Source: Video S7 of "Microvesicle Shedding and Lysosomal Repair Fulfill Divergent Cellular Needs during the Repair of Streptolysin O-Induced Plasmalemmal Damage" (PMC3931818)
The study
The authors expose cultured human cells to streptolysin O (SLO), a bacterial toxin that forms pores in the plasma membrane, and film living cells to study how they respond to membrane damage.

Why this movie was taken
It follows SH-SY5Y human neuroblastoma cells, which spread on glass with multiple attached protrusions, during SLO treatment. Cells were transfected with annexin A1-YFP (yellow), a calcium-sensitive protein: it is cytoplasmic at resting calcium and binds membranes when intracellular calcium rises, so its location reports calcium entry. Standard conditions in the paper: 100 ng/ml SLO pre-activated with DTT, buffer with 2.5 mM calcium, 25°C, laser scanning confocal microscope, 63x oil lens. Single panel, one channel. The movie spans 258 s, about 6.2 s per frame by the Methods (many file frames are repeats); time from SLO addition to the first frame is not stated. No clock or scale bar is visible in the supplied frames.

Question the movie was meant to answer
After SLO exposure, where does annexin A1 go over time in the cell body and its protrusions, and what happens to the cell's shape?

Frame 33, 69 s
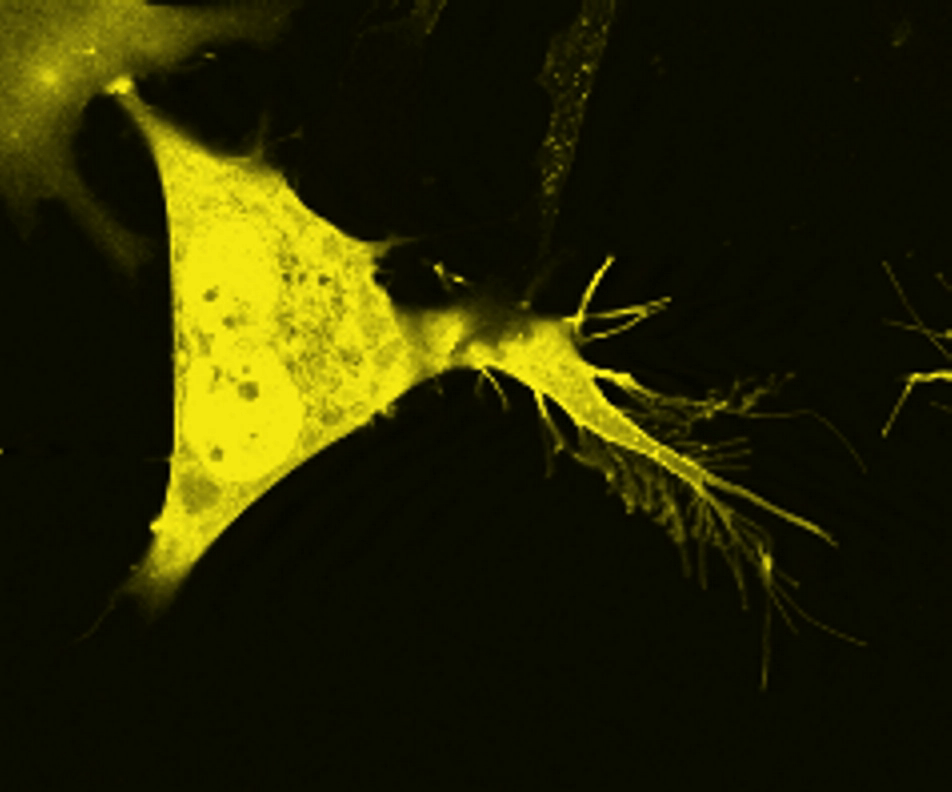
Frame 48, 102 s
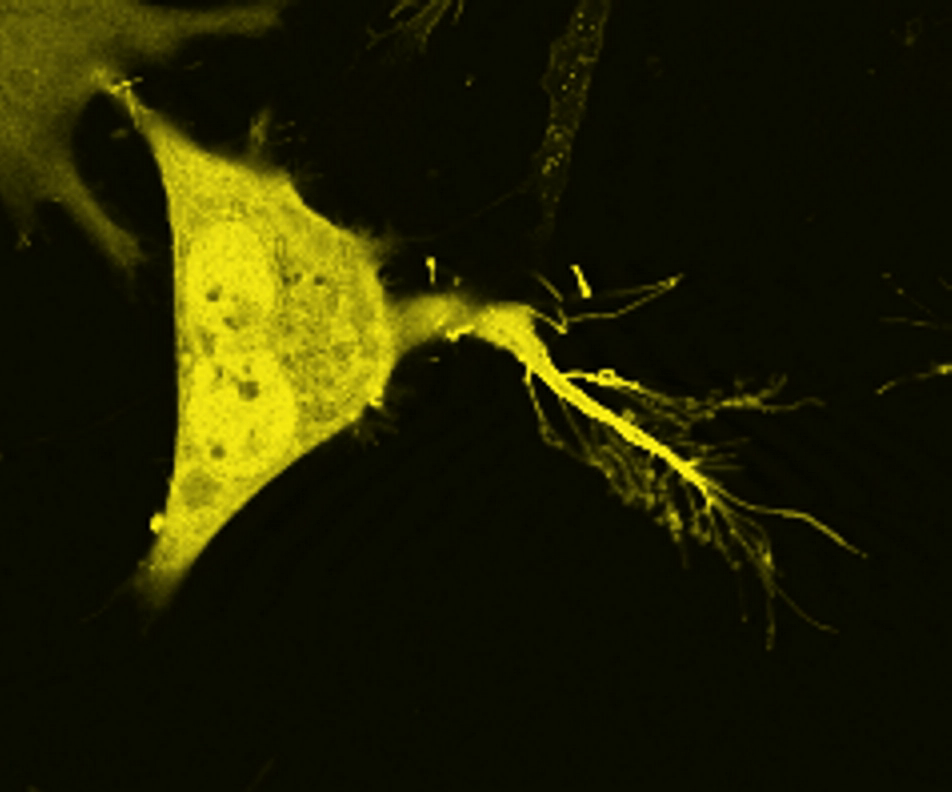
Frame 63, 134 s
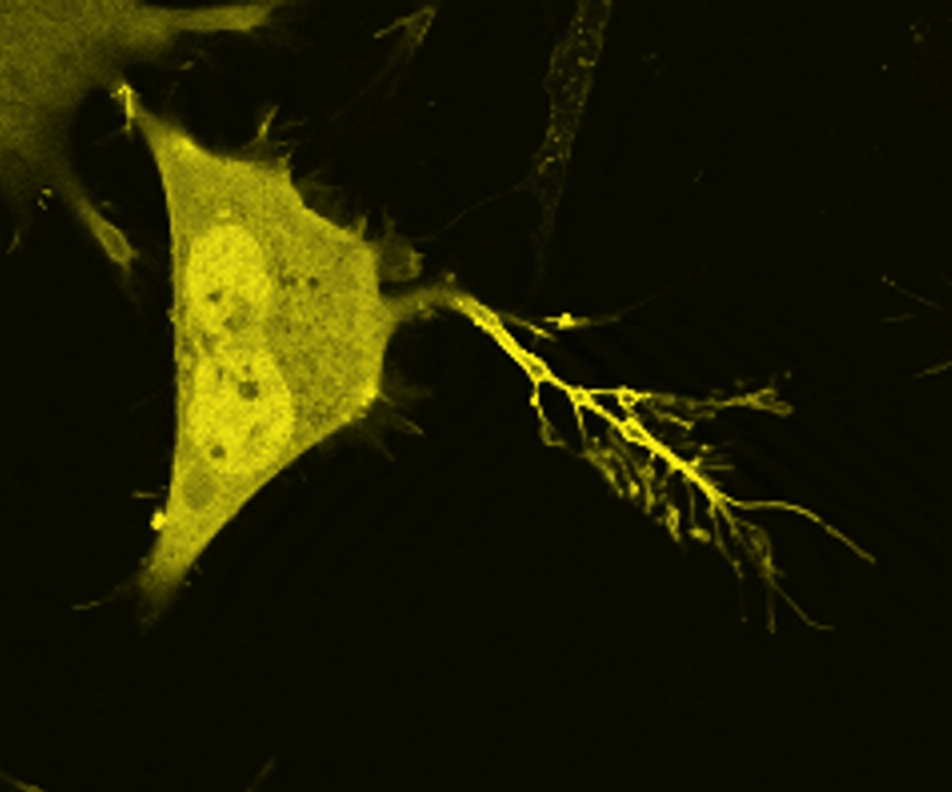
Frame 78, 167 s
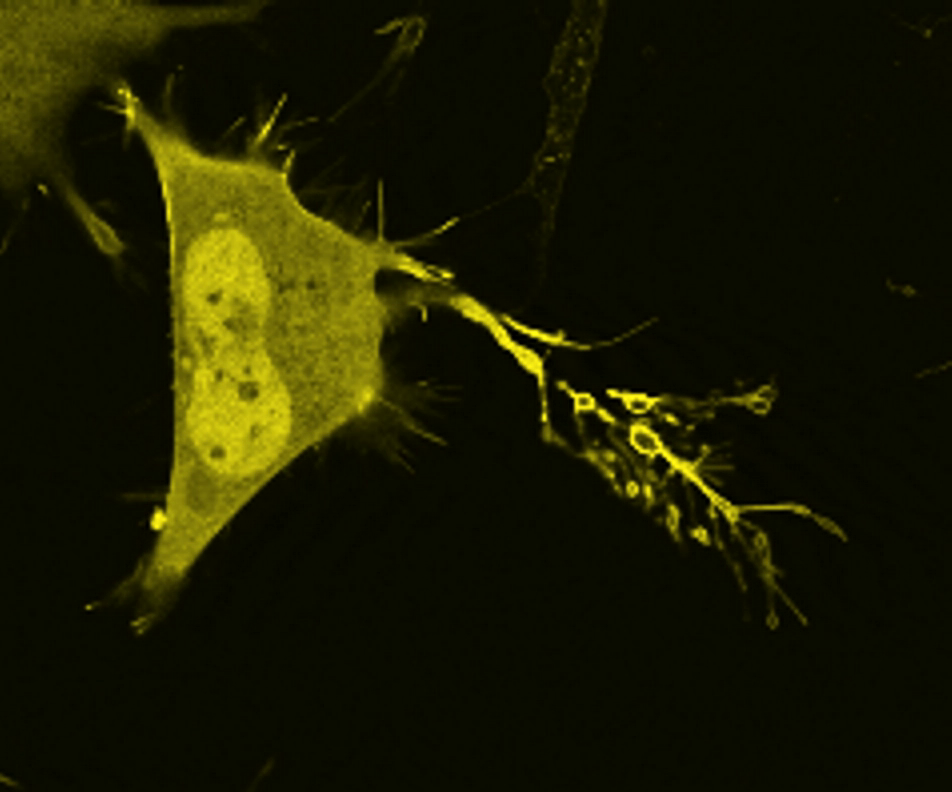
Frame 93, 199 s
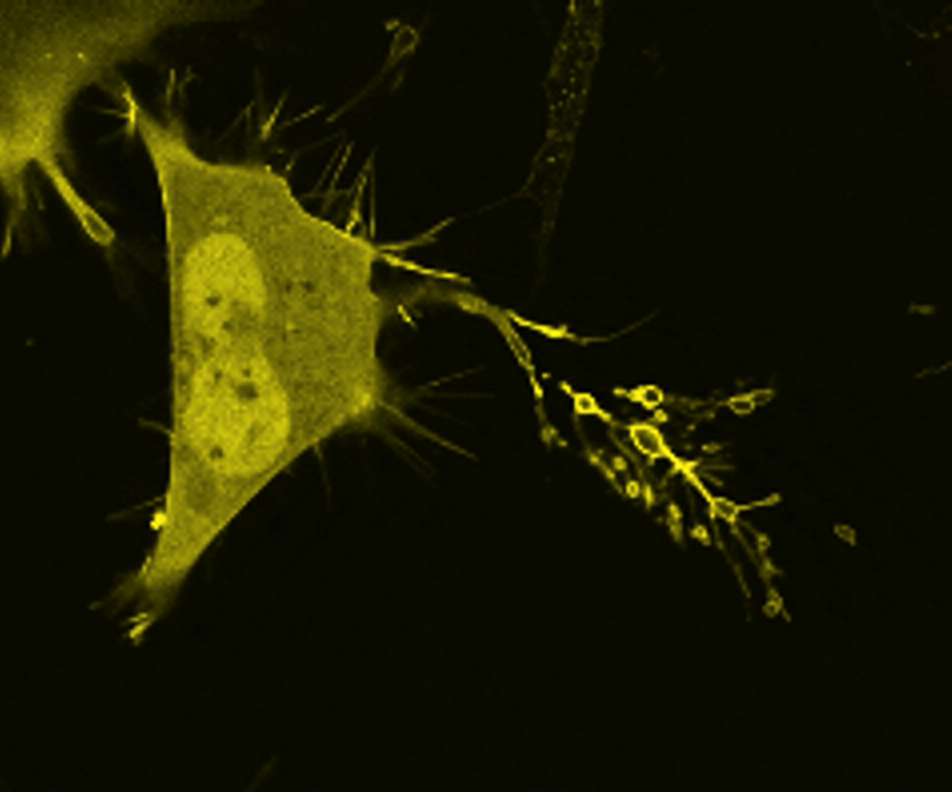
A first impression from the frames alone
One corner repeatedly binds and releases annexin A1 before the lasting switch. Seen (with measurements in the notes): at 76, 115 and 160 s the corner and adjoining margin gain annexin A1 while nearby cytoplasm loses about a quarter to a third of its signal and then recovers partly or mostly, with little nuclear change at 115 and 160 s. A further episode follows at 173 s. Recovery becomes poorer with time. Inference: this looks like local calcium entry that is repeatedly brought under control until defence fails. New pores in the same area, a repair plug that reopens, mechanical stress at the tether, or calcium-store release could each produce repetition. The first gaps are about 39 and 45 s and the next about 13 s, so a regular oscillator is not supported.

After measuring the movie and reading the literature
A poisoned cell's corner recovers several times
In one toxin-damaged cell, a corner three times draws a calcium-sensing protein onto its edge and lets it go again within seconds to tens of seconds before the cell finally fails, which suggests, but does not prove, repeated local calcium leaks.

The cause cannot be tested here: there is one channel, no calcium indicator, no entry dye and no blocker. What follows separates what is seen from what is inferred, and it concerns one corner of one cell.

Annexin A1 leaves the cytoplasm for membranes when calcium rises high enough. In this neuroblastoma cell the upper-left corner, tethered to a neighbour, shows three clear reversible episodes while the toxin destroys the long protrusion. At 76, 115 and 160 s the cytoplasm behind the corner loses 24, 28 and 39 % in one scan while the margin gains 31, 34 and 69 %; both nuclei stay within 2 %. Of 76 tiles over the cell body, 9, 8 and 14 fall by more than 15 %, and 9, 7 and 9 of these recover.

Several details go against the first reading. At 173 s the cytoplasm is rising, so this is not a fourth episode; the drop at 193 s runs into final failure. Recovery took about one, two and four scans but the third was nearly complete, so it was not poorer. The corner is not unique: bottom-corner and right-side cytoplasm also dip, and 8 of 18 other scans contain some dipping tiles. The corner's summed signal wanders by about 10 % at other scans and rises after the third event, and the margin measure is edge-sensitive, so movement may contribute.

Repeated local cycles occur in 2 of 4 toxin movies opened: three in one bleb in S6, and several dips at the cell base in S9, where edge movement also enters. In toxin-free S2, 0 of 46 tiles dip after start-up, but those are HEK cells.

The likeliest reading is repeated local calcium entry through pores, each time brought under control until defence fails. Store release, a reopening plug and, less likely, the neighbour or contraction remain possible.

The source paper already reads local translocation and return as pore elimination, shown as single cycles. Its figure of this cell, 6A, misses the episodes and the text read does not mention them. Repeated calcium flashes with recovery are published for candidalysin, and multiphasic calcium is reviewed for pore formers. Earlier papers of the group could not be checked. This is a real further example of a known kind; what is left as new is the repetition at a cell-body corner before lysis.

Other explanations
1. Focus, laser or display change: unlikely as a global change, since both nuclei stay flat and the margin moves the other way; about 3 %.
2. Movement or squeezing of cytoplasm into a thin contracting corner: the sector-sum rise after event 3 and the edge-sensitive margin count for it; the interior position of the ROI and rapid return in two of three events count against it. About 12 % as main cause; may add to margin brightness.
3. Store release or other calcium channels: untested; a review lists store release for SLO. About 20 % as main source.
4. A plug that reopens at the same site: untested; compatible with repetition. About 20 %, overlapping the main explanation.
5. Signal from the neighbour: tether +93 % at event 1 but +6 and +13 % at events 2 and 3; neighbour +4, +5, +15 %. The coincidence at event 1 is evidence for it, and the small size later is against it. About 8 %.
6. Regular oscillator: not supported; 3 events, gaps 39 and 45 s.

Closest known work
Nearest: PMC3931818 (source, opened). Same toxin, reporter and reversible local translocation; shown as single cycles in neurite, protrusion and bleb. Left as new: three repeats at a cell-body corner in one cell that later lyses.
PMC8755444 (opened): candidalysin gives up to five short calcium flashes per cell in 15 min, needing external calcium and often returning to baseline, attributed to shedding of toxin-bearing blebs. Measured with GCaMP6s; different toxin and cell. The idea of repeated leak and recovery is therefore already known.
PMC6215193 (review, opened): multiphasic calcium from pores opening/closing or being removed; store release for SLO.
PMC6024578 (review, opened): annexin A1 threshold.
PMC12847973 (opened): annexin A2/A6 half-times with SLO; no repeated local cycles in passages read.
Earlier papers of the same group on SLO repair versus lysis and on blebbing were not found by search and remain unchecked; they may already describe this.

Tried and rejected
Global focus/laser artefact: rejected. Comparable fourth episode at 173 s: rejected. 'Poorer' recovery: not supported; 'slower' is only descriptive with n = 3. Exclusive single site: rejected. Neighbour-driven signal: weak. Signal conservation as proof: withdrawn, because the sum wanders about 10 % at other scans. 'Almost no dips between events': withdrawn; 8 of 18 other scans have some. S2 dips: first two kept steps only. S11 timing: not measured.

